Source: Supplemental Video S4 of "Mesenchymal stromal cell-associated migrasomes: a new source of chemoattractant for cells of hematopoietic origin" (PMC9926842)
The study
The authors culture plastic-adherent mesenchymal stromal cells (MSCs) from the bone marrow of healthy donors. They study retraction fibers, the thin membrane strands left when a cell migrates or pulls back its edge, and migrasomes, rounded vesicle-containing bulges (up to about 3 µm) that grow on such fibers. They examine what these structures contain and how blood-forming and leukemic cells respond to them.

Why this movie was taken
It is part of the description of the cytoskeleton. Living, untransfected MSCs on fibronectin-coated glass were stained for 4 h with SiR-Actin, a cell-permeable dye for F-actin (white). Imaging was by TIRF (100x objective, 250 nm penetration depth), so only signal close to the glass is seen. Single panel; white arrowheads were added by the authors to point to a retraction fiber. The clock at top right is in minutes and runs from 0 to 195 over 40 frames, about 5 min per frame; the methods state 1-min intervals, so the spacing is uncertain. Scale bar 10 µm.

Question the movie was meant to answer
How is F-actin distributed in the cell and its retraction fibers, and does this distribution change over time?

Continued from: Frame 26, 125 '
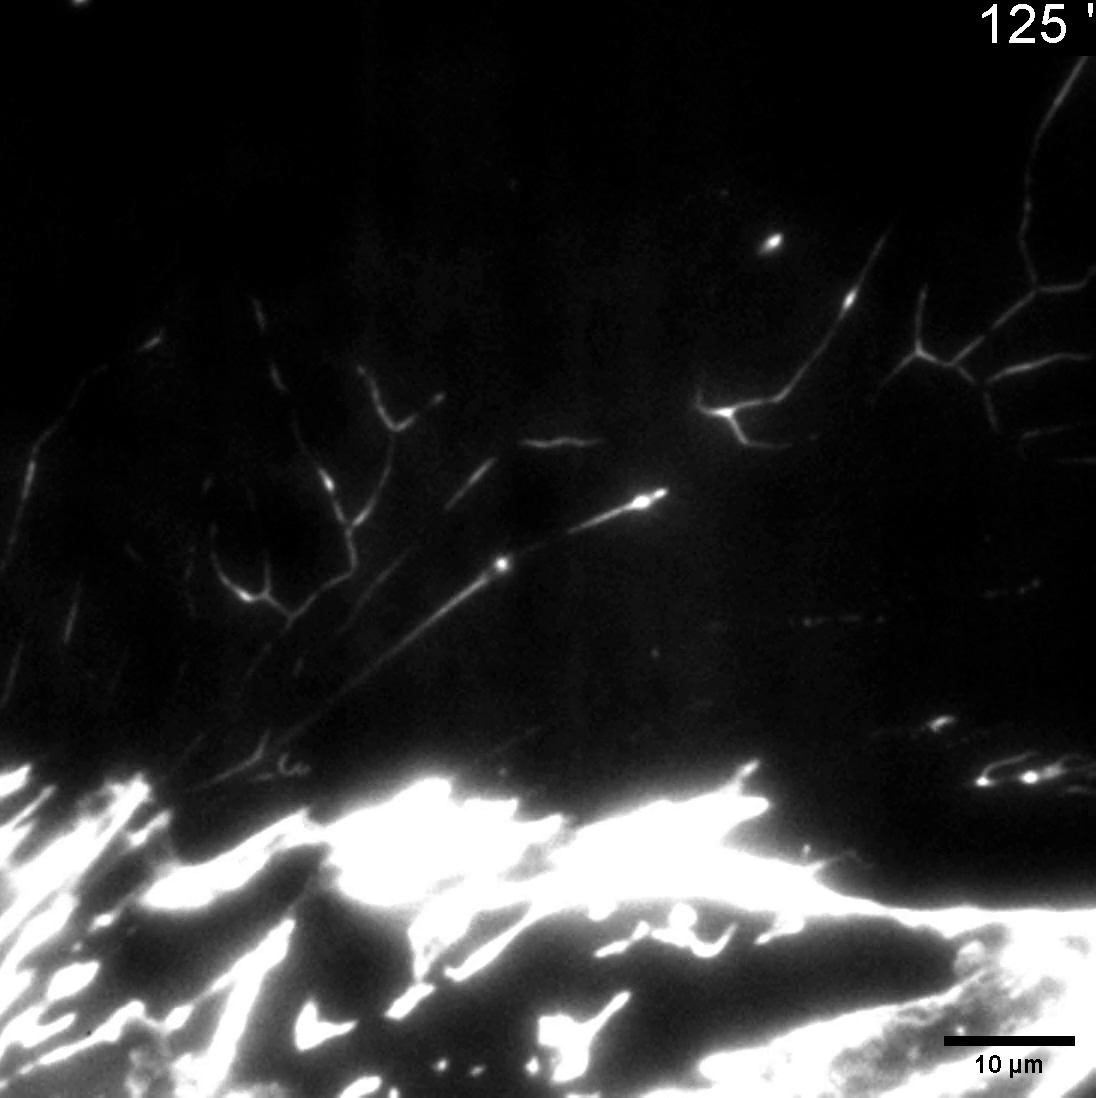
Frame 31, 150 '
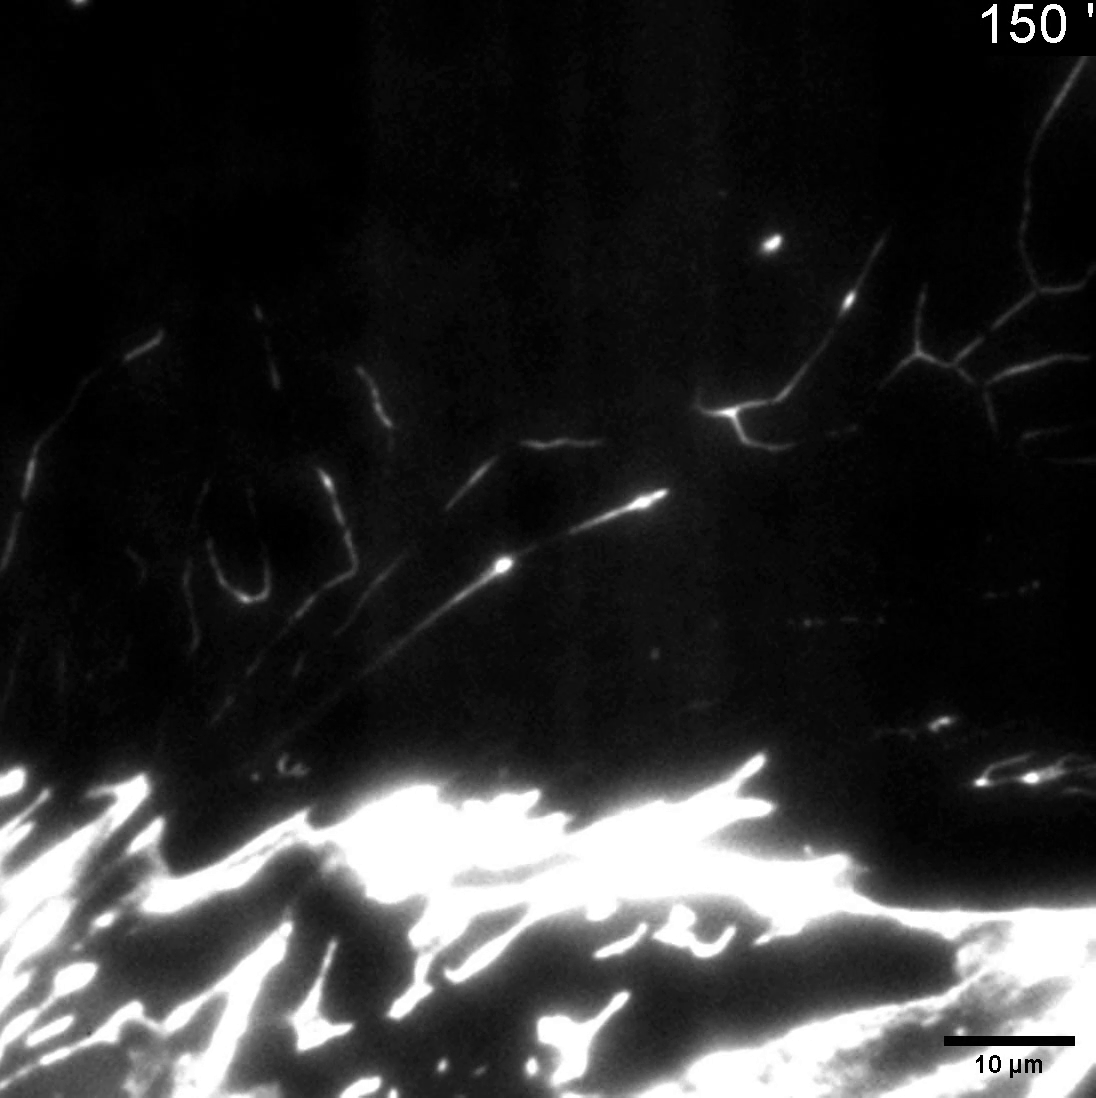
The branched fiber network abruptly loses links after holding its shape for most of this interval. Between 145 and 150 min, actin disappears from the stem of the outer fork and from the short bridge to the V-shaped branch. The V rounds into a U, as expected when its vertex loses a pulling branch, while F-actin on the remaining limb becomes clearer along a straighter path toward the cell. An adhesion or strand may have failed under tension, or filaments may have withdrawn from membrane that is still there.

The track that the marked segment left refills: a new F-actin length grows clearer beside the U and creeps about 3 µm cellward by 150 min. The second travelling segment follows a curved track into a spike and is indistinguishable by about 140 min, so its actin has probably rejoined the cell. On the two-foci fiber, both sites stay anchored and the outer focus and its knob largely blend again. Its inner stretch reaches the margin at 140 min, then dims along its cellward half by 150 min, so actin there is not stable.

Inside the cell, a thin F-actin bundle emerges from 135 min and thickens beside an existing patch, while the right part of the margin advances by up to 3 µm: the cell rebuilds bundles near the glass as its fibers lose actin.

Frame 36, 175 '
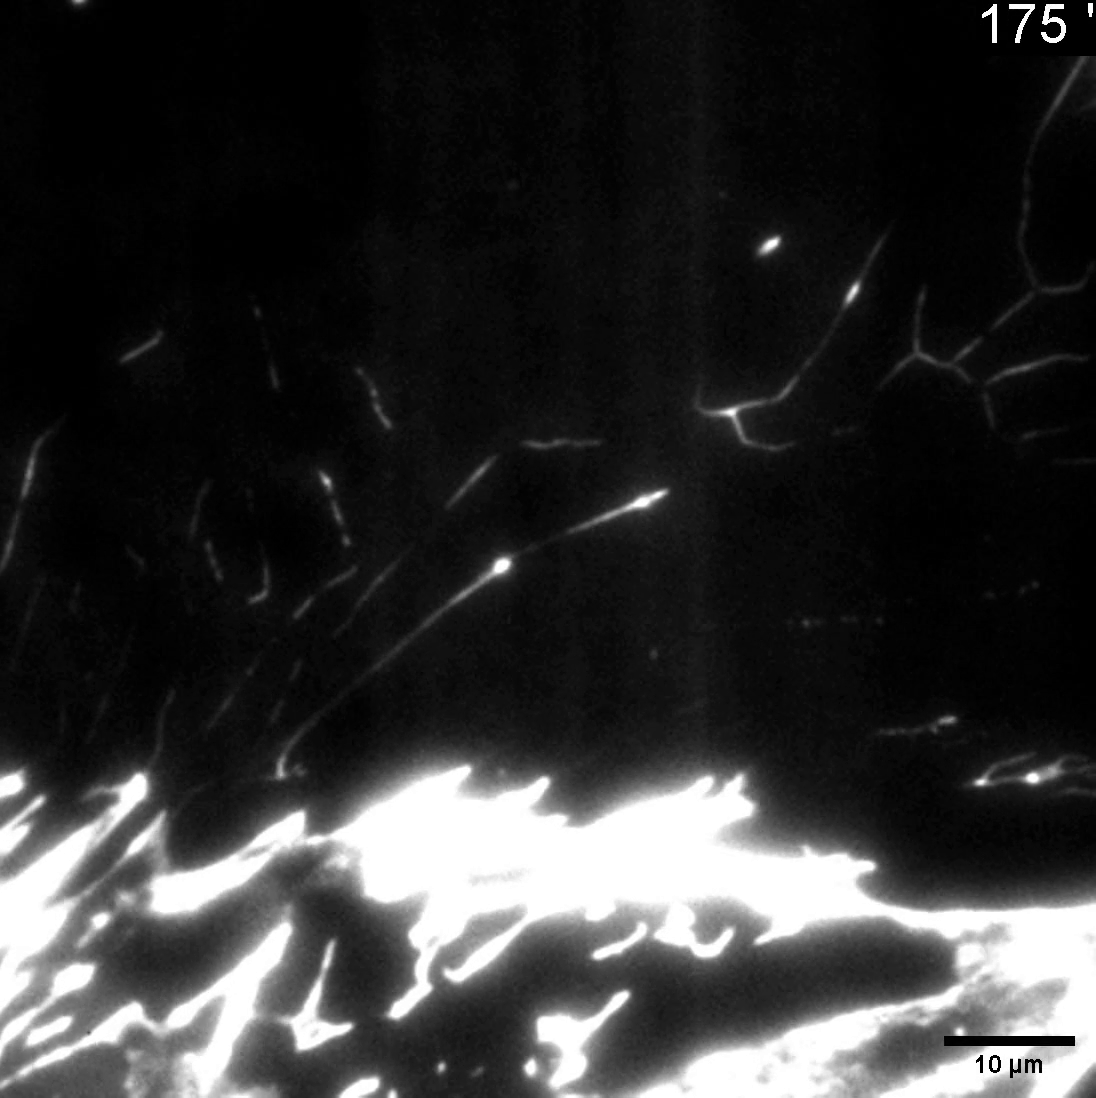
F-actin along the left-hand fibers now breaks into segments that mostly stay in place. By 165 min the U-shaped strand loses F-actin from part of its base while its limbs remain, and the neighbouring kinked fiber separates into dashes. A free membrane strand should recoil or straighten, so these gaps suggest filaments severing, contracting or sliding inside a persistent tube, though no membrane marker confirms one.

One broken length is then carried off along the same bent track as the marked segment an hour earlier: the lower part of the strand left of the U creeps until 165 min, then travels roughly 4–5 µm per 5-min step and reaches a spike tip by 175 min, while its outer piece stays behind. F-actin has thus refilled a vacated track and been drawn in again, which is easier to explain by filaments moving through a lasting tube than by a strand detaching and recoiling.

By 155 min the inner stretch of the two-foci fiber, dim at 150 min, is filled again down to a hooked structure beside the margin, and it stays so to 175 min with both foci anchored. Filaments may have extended or slid in, or the strand may have settled into the TIRF layer. The margin remodels locally, with one spike shortening and others extending by about 2 µm.

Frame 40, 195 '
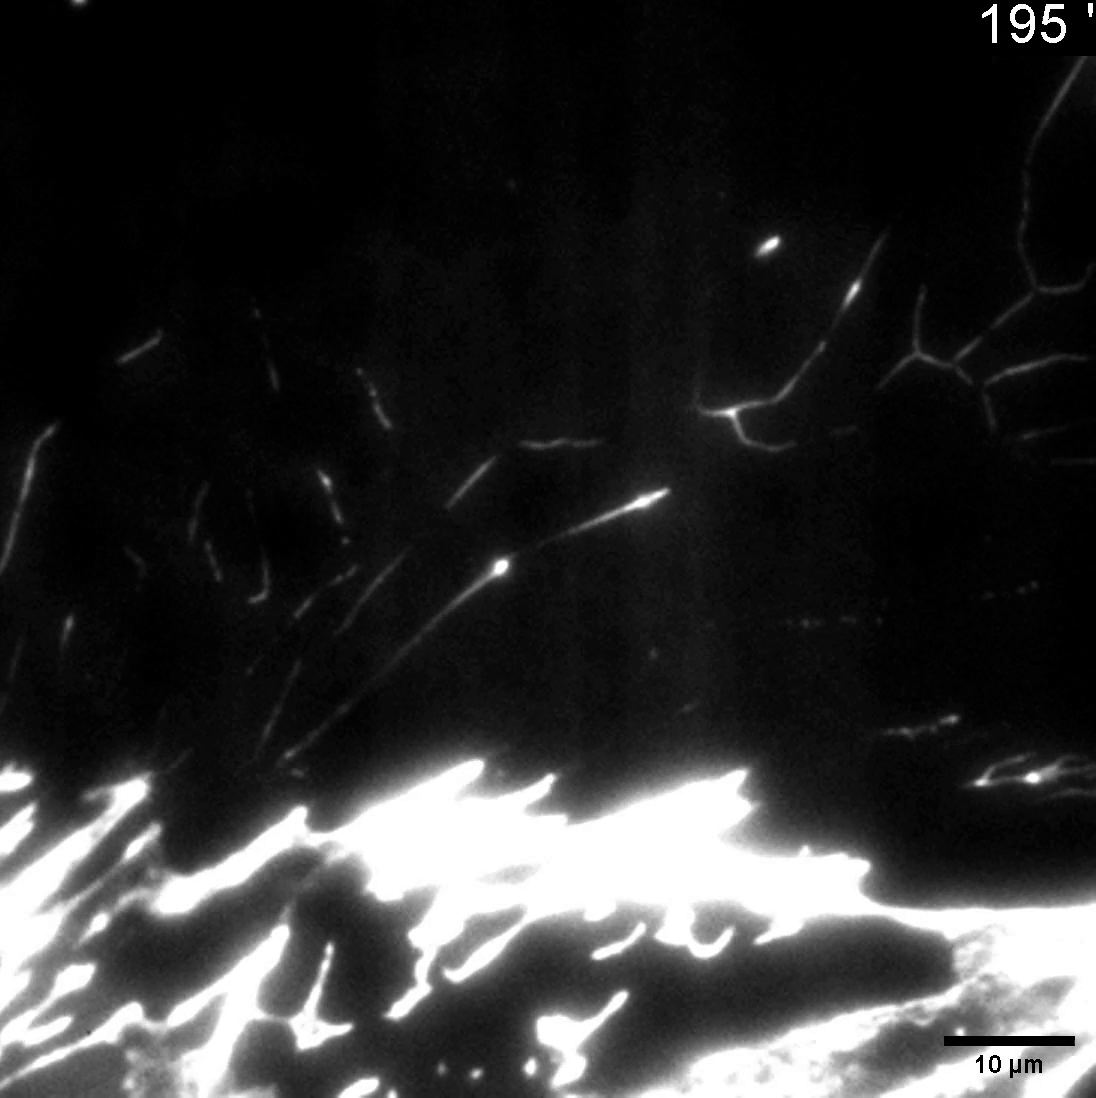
The cell again empties and refills the inner stretch of the two-foci fiber with F-actin. The stretch dims by 180 min and is largely gone by 185 min, together with its hook, while the outer half near the round focus remains. By 195 min actin again reaches nearly to the margin, on a straighter path. Having happened once before, around 150 min, this looks like a repeated exchange: filaments were probably drawn in or lost, then extended or slid in again within a persistent membrane tube, perhaps now under more tension. The whole stretch lifting out of the TIRF layer and settling back remains possible.

Selective transport continues nearby. The segment that reached a spike tip can no longer be distinguished by 185 min, and its neighbour, which had waited on the forked fiber's route, stays still until then before moving about 6 µm cellward to the margin. On another strand, the outer dash keeps its place while an inner dash slides cellward; by 185 min F-actin joins them, and the inner end advances a further 2 µm. This suggests filaments sliding and filling in rather than recoil.

Both foci and the distant branched strands stay anchored. At the movie's end, F-actin is patchy and stable far out, but redistributed near the cell.

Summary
The mesenchymal stromal cell holds fibronectin through persistent attachments while its margin remodels, and it draws F-actin in along selected retraction fibers throughout the movie. At 0 min, branched strands already lie outside a margin of thick bundles. A segment near the margin slides about 6 µm inward within the first 10 min. By 20–25 min the cell thins part of its edge into a strand, whose actin soon fades. Further segments reach the margin around 40, 70, 80, 115, 130–140 and 175–185 min, several along tracks already used. The track of the marked segment carries F-actin in at 30–40 and 85–115 min, refills, and delivers again at 165–180 min. Between 145 and 175 min the fibers on the left lose links and break into dashes that mostly stay in place. This fits filaments sliding, severing or contracting inside surviving membrane tubes, though some strands may have slipped. The two-foci fiber stays anchored while its inner stretch reaches the margin, dims at 150 min, refills, empties by 185 min and refills by 195 min. One part of the margin retracts early; the right part later advances about 3 µm.

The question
The movie answers the question partly. F-actin forms dense bundles in the cell, and in retraction fibers it forms thin, discontinuous segments with concentrated foci and vertices (0 min). The distribution changes with time near the cell: segments travel inward from the start, the segment still approaching at 100 min is gone by 125 min, and continuous strands at 125 min are separate dashes at 175 min. Far strands largely keep their shape and the main foci keep their sites, so change is local. Movement is safer evidence than brightness: an isolated spot also brightens until it saturates, which suggests dye uptake or settling, while a distant vertex dims. Without a membrane marker, the movie cannot show whether dark stretches lack filaments, lack membrane or have left the TIRF layer, nor whether foci are migrasomes. SiR-Actin may also slow turnover. Rates depend on the clock, whose spacing is uncertain.

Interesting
1. Actin segments wait, then move cellward at about 3–5 µm per 5 min, often fastest near the margin, and the same track is used repeatedly. I am confident of the movement, not the mechanism. In filopodia, tracer beads coupled to actin drift toward the cell with retrograde flow (PMC8960877). In membrane tubes pulled from neurons, actin grows and retracts in cycles with contraction that does not need myosin II, but retraction is fastest near the tip and jasplakinolide abolishes the force cycles (PMC13578904). Two-colour membrane and actin imaging with photoactivated marks, plus myosin II inhibition, would separate pulling from strand slippage.

2. The inner stretch of the two-foci fiber empties and refills twice, each time within about 20 min, which suggests that an old fiber can still exchange actin with the cell. I am moderately sure, since vertical movement could mimic it. Alternating TIRF and widefield imaging, then photobleaching a LifeAct-labelled fiber, would test this.

3. A bright junction shifts about 2 µm between 50 and 150 min, fastest at 85–100 min, leaving a short stub at its former site, and then remains stable. Branches may zip together under tension around a fixed adhesion. The shift is clear, but the zipping is a guess. Imaging membrane with paxillin or integrin, and laser-cutting one branch, would test it.

